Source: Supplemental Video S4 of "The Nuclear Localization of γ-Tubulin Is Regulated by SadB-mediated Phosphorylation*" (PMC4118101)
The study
The authors ask what controls where γ-tubulin is in mammalian cells, and whether serine 385, near its nuclear localization signal, matters for this and for the cell cycle. They compare GFP-tagged versions with the normal serine (S385), a non-phosphorylatable alanine (A385) or a phosphomimetic aspartate (D385).

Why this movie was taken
It follows a live mitotic human U2OS cell expressing S385-Cγ-tubGFP, the C-terminal part of γ-tubulin (residues 334-452) with normal serine 385. Green is this GFP fusion; there is no separate DNA or microtubule marker. Single confocal panel, ×63 lens; the matching DIC view is a separate video. The methods give one image every 2 min; 67 frames would be about 2.2 h. No clock or scale bar is visible in the frames supplied.

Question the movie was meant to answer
Where is the tagged fragment over time, and what happens to the mitotic cell expressing it?

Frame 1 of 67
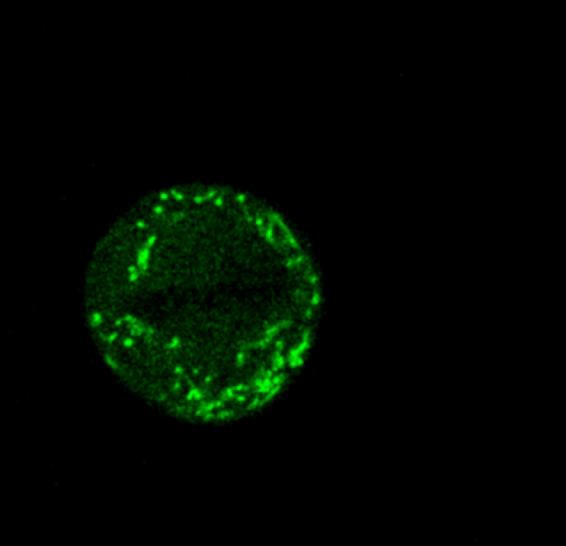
This U2OS cell has rounded up for division and is probably in metaphase. Normally, centrosomes enriched in γ-tubulin ring complexes nucleate microtubules at the two spindle poles, the spindle aligns the chromosomes midway between them, and the checkpoint delays anaphase until every kinetochore is attached. The cell here expresses only residues 334-452, which lack γ-tubulin's N-terminal GTP-binding domain, so the fragment is not expected to nucleate microtubules as the full protein does. It keeps the nuclear localization signal and a normal serine 385, so the experiment asks where this region goes and whether a cell carrying it can finish mitosis.

The fragment is spread thinly through the cytoplasm but is depleted from a band across the cell's middle, most likely the chromosome plate seen edge-on, although there is no DNA marker to confirm it. The spindle axis would then run perpendicular to that band, yet no pair of compact foci marks the poles in this optical section. Instead, the fragment concentrates in dots and short, curved threads, mostly near the cortex and outside the presumed spindle region. Mitotic mitochondria are often displaced in this way, so the threads may be mitochondria-associated; assemblies of the fragment itself are another possibility.

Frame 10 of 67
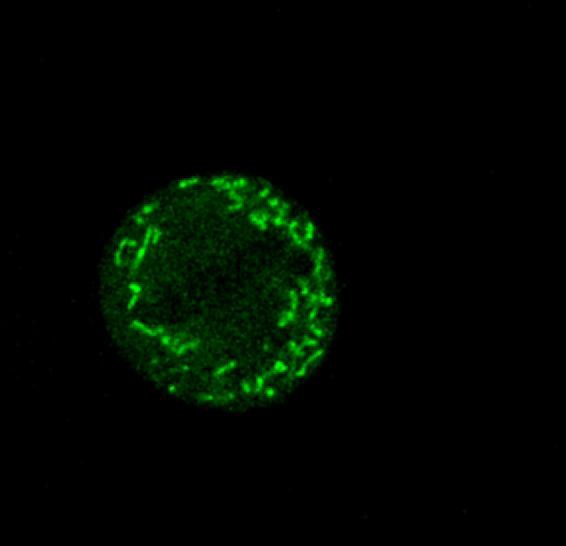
The cell stays in metaphase for about 16 minutes, at the stated frame interval, and by 18 minutes is at the brink of anaphase. It remains round, with no furrow. The fragment-poor band is still single, and in the matching DIC view it coincides with a row of chromosomes, so it is the metaphase plate. In the last step the band widens and fades, and the chromosomes look less tightly aligned in DIC. The plate may be loosening as cohesion is lost, or tilting out of the section. Such a stay is within the usual range for metaphase, so it does not show that the fragment delays division. The plate has turned gradually by about 20 degrees. Refractile inclusions seen in DIC keep their places in the cell, so the spindle itself is turning, probably as cortical dynein pulls on its astral microtubules, rather than the whole cell rotating.

The fragment-bearing threads rearrange between frames, forming longer filaments and small loops, yet they stay outside the central region and now outline much of its edge. This mobile, tubular form fits mitochondria excluded by the spindle better than fixed aggregates, but a mitochondrial marker would be needed to confirm it. Because this is one optical section, apparent lengthening may be threads moving into focus. Still no paired polar foci appear.

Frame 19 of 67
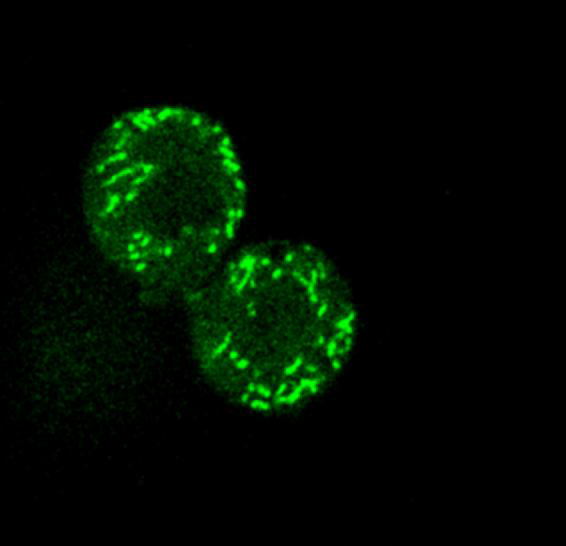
The checkpoint has been satisfied, and the cell has gone through anaphase and most of cytokinesis. The change is abrupt. About 2 minutes into the interval the cell is still nearly round, but its single band has dissolved and the matching DIC view shows the chromosomes already moving apart. At about 4 minutes the cell has elongated along the spindle axis with a fragment-poor mass in each half, at 6 minutes it is furrowed, and by 8 minutes the furrow is deep, probably closed by a RhoA-driven actomyosin ring positioned by the anaphase spindle. The two masses coincide with the separated chromosome sets in DIC, which confirms that the earlier band was the metaphase plate. The fragment therefore does not block anaphase or furrowing in this cell.

Both daughters inherit fragment-bearing threads, which surround the chromosome regions and line the cortex, as expected if mitochondria are partitioned between them. The daughters have rounded up and still seem joined on one side, so abscission is not shown. Their central regions are now rounder and contrast less with the cytoplasm. Nuclear envelopes may be re-forming and beginning to import the fragment through its localization signal, but chromosome decondensation or a focus change could look similar.

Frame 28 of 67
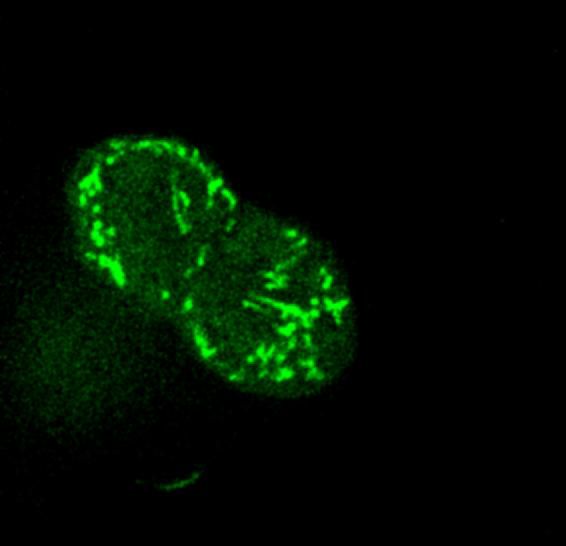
The daughters are leaving mitosis: they press together along a broad face, and the deep cleft between them becomes a shallow notch. Cortical tension is probably falling while cell-cell adhesion grows. The furrow has not regressed: from about 12 minutes into the interval the matching DIC view shows a fine line across the contact, soon spanning its width, and fragment-bearing threads line both sides of it. These are two cells pressed together, although abscission itself is not shown. Midway, a neighbouring cell lying lower flashes bright for about 6 minutes and fades as the section dips toward the substrate and returns, so some changes in threads are optical.

The central regions fill with diffuse fragment within about 6 minutes and now nearly match the cytoplasm, while staying smoothly bounded by threads. This strengthens the case for re-formed nuclei admitting the fragment. At about 40 kDa with GFP, though, it could enter by slow diffusion as well as by import, and it does not clearly accumulate there.

Most of it still concentrates in threads, which join into long arcs around one nucleus and gather on the outer side of the other. Mitochondria re-fusing as CDK1 activity falls would explain this.

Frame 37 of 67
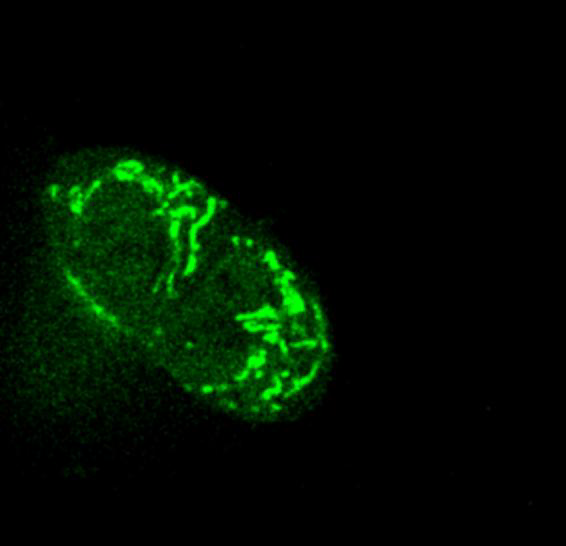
The daughters continue into early interphase, relaxing against each other over about 18 minutes until the notches between them almost vanish and the pair shares one oval outline. One daughter also extends a thread-poor margin at its free end, probably the start of re-spreading as mitotic cortical tension falls and adhesion to the substrate returns. They remain two cells: the matching DIC view keeps a straight line, doubled in places, across the whole contact, as two apposed membranes would look. Their outline is therefore shared by adhesion, not by furrow regression. Both nuclei show rounded nucleoli in DIC by about 64-68 minutes from the start, so nuclear structure and probably rRNA synthesis are returning. One nucleus already straddles a wedge of granules and fibres converging on the contact.

The fragment-bearing threads redistribute differently in each daughter. In one they gather beside the nucleus near the contact, first as a curled tangle and then as long tubules; in the other they stay mostly on the far side of the nucleus. Mitochondria fusing and moving along rebuilt interphase microtubules would fit, although small focus shifts also bring strands near the contact in and out of view. The nuclear regions brighten a little but do not clearly exceed the cytoplasm.

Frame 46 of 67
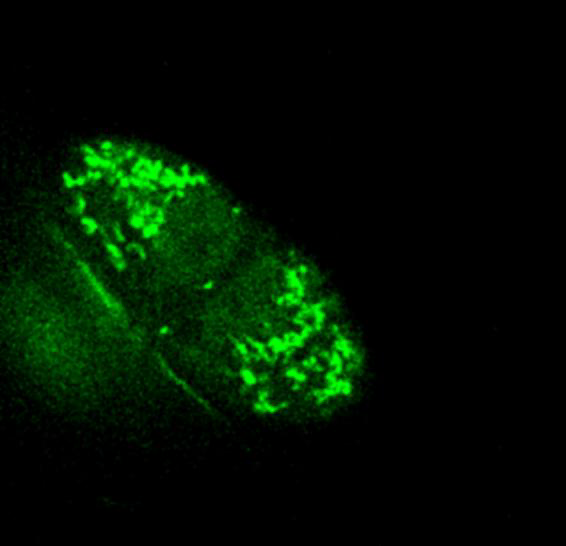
Each daughter is now polarising its cytoplasm, with its nucleus toward the shared contact and its fragment-bearing threads massed on the far side. The strands between the nuclei shorten to a few rods within about 8 minutes, then to isolated dots, while the outer clusters become dense, tangled networks. In other human cells, mitochondria are carried along microtubules away from the division plane at the end of mitosis by Miro and Cenp-F (PMC4538849); a similar process may be acting here, with neither mitochondria nor microtubules marked. In the daughter whose threads had arched over its nucleus, they later spread across part of that region, so a focus change probably contributes.

Both nuclear regions become brighter than the thread-free cytoplasm near the contact, by roughly one and a half times, with a darker strip separating them. Nuclear enrichment, possibly through the localization signal, is now plausible, although thin cytoplasm could exaggerate it. In the matching DIC view a fine line still runs along the strip, consistent with a membrane boundary between the two nuclei. Thin, straight lines beside the daughters come and go. By the end of the interval a refractile edge follows the same flank in DIC, so they are probably the folded margin of the dim neighbouring cell, not fibres of the fragment.

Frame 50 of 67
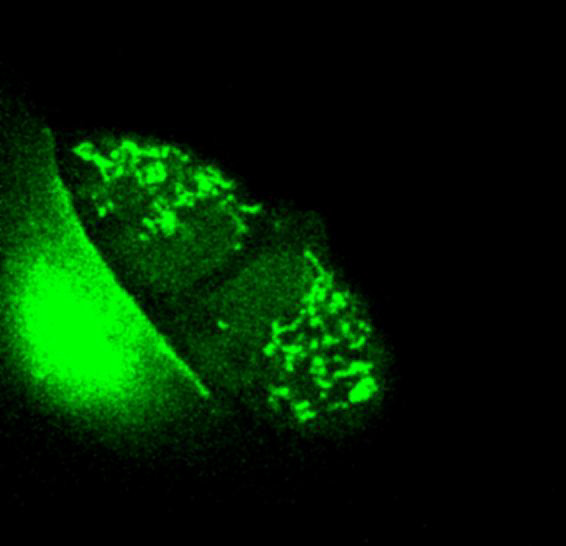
The daughters keep re-spreading while the imaged section sinks toward the substrate and into a lower-lying neighbouring cell. Over about 8 minutes this neighbour brightens steeply, ending as a saturated, blurred mound, while the daughters stay about as bright, so a detection change is unlikely. In the matching DIC view the neighbour is flat, and the substrate-level cells sharpen as it brightens, so it is neither rounding nor making new protein at this rate. It simply expresses much more of the fragment than the daughters do. The straight lines on the daughters' flank now join into its continuous border, probably a thin fold lying against them.

In the daughters, the paired nuclear regions remain slightly brighter than nearby cytoplasm, supporting modest nuclear enrichment without proving import. The dark strip between them sharpens, and DIC shows a fine line there, consistent with a cell-cell boundary. A small thread-free bulge appears beside the contact in the last frame only; its rounded, clear outline in DIC resembles a bleb more than a lamella. Fragment-bearing threads loop around a dim cytoplasmic patch in one daughter, then open up and reach along its nucleus toward the contact, consistent with mobile mitochondria; the other daughter's network stays on its far side.

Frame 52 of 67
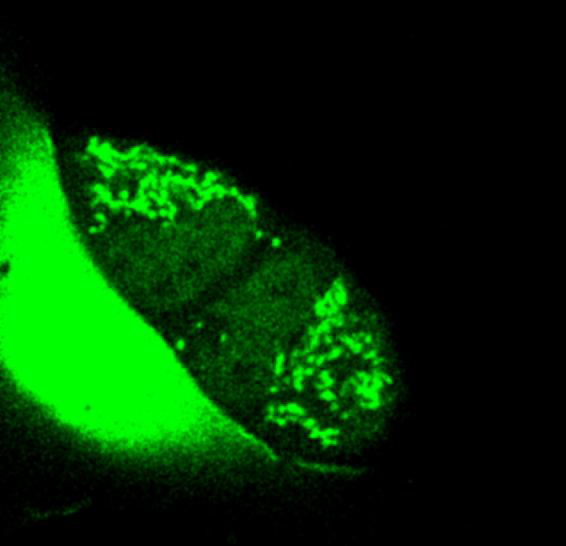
The section now cuts through the neighbouring cell, which lies along the daughters' flank as a broad, strongly expressing body. Within one step, its blurred mound becomes a much larger saturated area with a sharp border and a few small voids, probably vesicles or vacuoles. The daughters stay about equally bright. In the matching DIC view this cell is flat, with its outline unchanged, while fine detail at the substrate sharpens, so the focal plane has moved into it. Its thin edge also reaches farther along the daughters, and faint edge-like lines appear beyond it. Saturation hides how the fragment is distributed inside it.

The daughters remain paired, with two weakly enriched nuclear regions and a dark, less distinct strip between them; DIC still shows a fine line along it. In one, threads over the nucleus disappear and a network now follows its outer border; in the other, they remain on the far side. Mitochondria moving around the nuclei would fit, but refocusing probably contributes. The thread-free bulge beside the contact flattens within about 2 minutes into a smooth outline, as a retracting bleb would, though loss of focus could contribute.

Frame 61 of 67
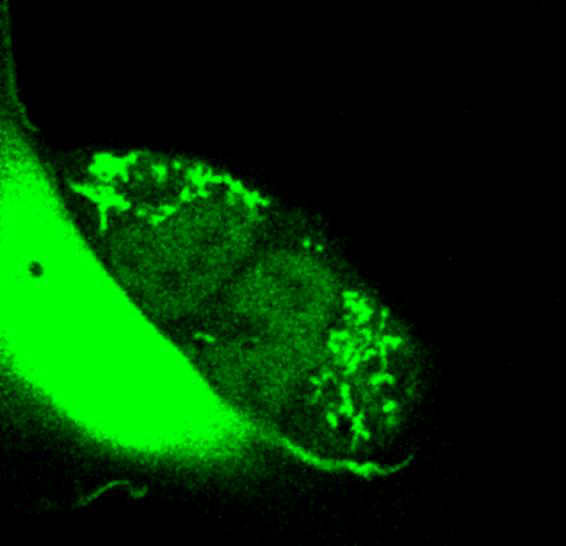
The daughters stay in early interphase as a close pair, while the neighbouring cell extends around one of them. Over about 18 minutes, its broken edge becomes a continuous thin arc under that daughter's free end. The arc persists and thickens, and other edge lines change shape between frames, so this is probably a ruffling lamella driven by actin assembly. The bright body briefly shrinks about 6 minutes in and then recovers, while the daughters also dim slightly. This supports a focus contribution to its earlier sudden appearance.

Both nuclear regions remain weakly enriched, and the dark strip between them persists, consistent with separate daughters without showing abscission. The fragment does not build up further in the nuclei, so import, if active, may be balanced by export or retention on the threads. In one daughter the threads ring a dim patch and then regroup into branched clusters; in the other they become sparser and clumpier. Mitochondrial remodelling fits, but threads leaving focus could look similar.

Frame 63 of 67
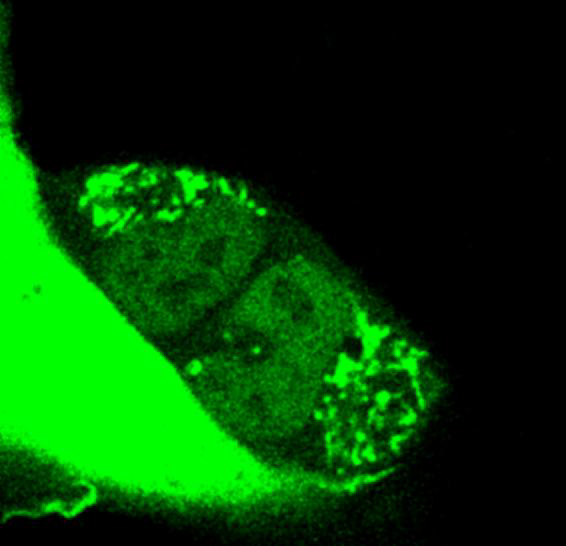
The daughters look like early-G1 cells with well-formed nuclei that already hold nucleoli. Both nuclear regions are now more sharply bounded and brighter than the nearby cytoplasm, and the several dark patches inside them grow clearer over these 4 minutes. The patches coincide with the rounded, refractile nucleoli of the matching DIC view, where they were visible about an hour earlier. The fragment is therefore low in nucleoli; the patches become clear because the section now passes through mid-nucleus, not because nucleoli are newly forming. The dark strip between the nuclei sharpens too, so extra import cannot be inferred from the added contrast.

One nucleus is indented near the contact, around a pocket that DIC shows filled with small granules. In and beside it, a short thread gives way within 2 minutes to a ring-like spot and smaller dots, which persist. Similar spots came and went here earlier, so curled or fragmented mitochondria passing through the section would fit; a centrosomal dot is possible but unmarked. The outer threads break into shorter rods and clumps in both daughters, consistent with mitochondrial remodelling.

The neighbour's saturated body widens, while its far edge thickens and then folds into a hook, supporting active ruffling.

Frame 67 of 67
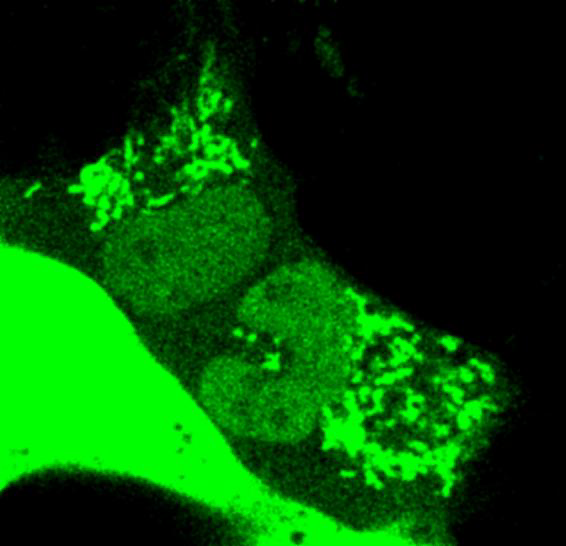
The daughters now look well spread, with two interphase nuclei, but much of this is probably a newly sampled plane. They change little for about 6 minutes; then, in the final step, wide cytoplasm and a tapering protrusion appear while the nuclei stay almost in place. In the matching DIC view, inclusions and neighbouring nuclei at the substrate sharpen in that same step, so refocusing fits better than such rapid spreading, although an unrecorded time gap is possible. The neighbour's outline changes too, and its thin arc disappears.

Both nuclei are sharply bounded and about twice as bright as the thread-free cytoplasm, strengthening the case for nuclear enrichment, by import or retention, although part of the last rise comes with the new plane. One is clearly indented around a granule-filled cytoplasmic pocket, where a short rod and then clumped dots succeed the ring-like spot. Most fragment remains in separate, branched threads, now reaching into the protrusion, as mitochondria along microtubules would.

The fragment itself shows no dividing boundary in the strip between the nuclei, but it does not label membranes. DIC resolved a line across the contact through much of interphase, and fine parallel lines remain there up to the final step. Two tightly apposed daughters are therefore more likely than a binucleate cell, although the membrane cannot be separated from the nuclear envelopes here and abscission is not shown.

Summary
In dividing cells, spindle microtubules align and separate the chromosomes, a contractile ring furrows the cell, and nuclei re-form. This U2OS cell did this while expressing the C-terminal γ-tubulin fragment. At the stated 2-min interval, it stayed in metaphase for at least 16 min, with a single fragment-poor band that matches the chromosome plate in the companion DIC view and turned by about 20 degrees. Chromosomes were separating by about 20 min, the cell had furrowed by 24 min, and the furrow was deep by 26 min.

From about 36 to 54 min the daughters pressed together, a boundary line appeared between them in DIC, and diffuse fragment filled the central regions, as nuclear envelopes probably re-formed. The fragment-bearing threads, probably mitochondria, stayed outside the spindle region, entered both daughters, then gathered mainly on the outer sides of the nuclei (about 90 min). Nucleoli were visible in DIC by about 64–68 min and appeared as fragment-poor patches when the section reached mid-nucleus (about 124 min). The late brightening of a flat neighbour, and at least part of the final spread shape, come from the focal plane moving toward the substrate.

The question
The movie answers this for one cell. The fragment is diffuse in mitotic cytoplasm, depleted from the chromosomes and concentrated in threads (frames 1–10), which hold about 30% of the signal in the section. It enters the nuclei after division (frames 19–28) and becomes brighter there than in thread-free cytoplasm, about 1.5-fold at frame 46 and about 2-fold at frame 67, although threads remain brightest and focus changes contribute. Import, passive entry and retention cannot be separated. No paired polar foci were seen in the sampled planes.

The cell passes anaphase, furrows and forms two nuclei with a boundary between them, so the fragment did not block mitotic exit here; abscission is not shown. In the companion D385 cell, which also divides, the fragment is almost wholly diffuse, with about 2% of signal in bright spots, and shows no clear nuclear enrichment. That fits a role for residue 385 in localization, but it is one cell of each kind, without an untagged or GFP-only control. The S385 recording starts in metaphase, so a delay cannot be judged.

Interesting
1. The brightest fragment pool is mobile, branched threads. In U2OS cells carrying a nearly identical GFP-tagged fragment (334–449), it formed strings that colocalized with a mitochondrial dye (PMC6123723), so mitochondria-associated strings are likely here. Fairly high confidence. The D385 cell lacks them, which suggests that residue 385 affects this association. Test with a mitochondrial dye in S385, A385 and D385 cells matched for expression.

2. The daughters share one smooth outline from about 70 min and end with nuclei close together, yet DIC shows a line across their contact from about 48 min that persists well into interphase. They are probably two tightly apposed cells; late fusion or an open bridge is less likely but not excluded, since membranes are unmarked and the line is hard to separate from the nuclear envelopes at the end. Test with a membrane marker, z-stacks and longer filming, scoring binucleation against GFP-only cells.

3. One nucleus is deeply indented around a pocket of granules and fragment-bearing dots (frames 63–67). In DIC it already straddles a wedge of granules and fibres converging on the contact at about 60 min, so the shape arises early. Microtubules from a centrosome or the division bridge might shape it; trapped organelles or uneven envelope re-formation are alternatives. The indentation is clear, its cause a guess. Test with centrin, lamin and mitochondrial markers, and with nocodazole added after division.

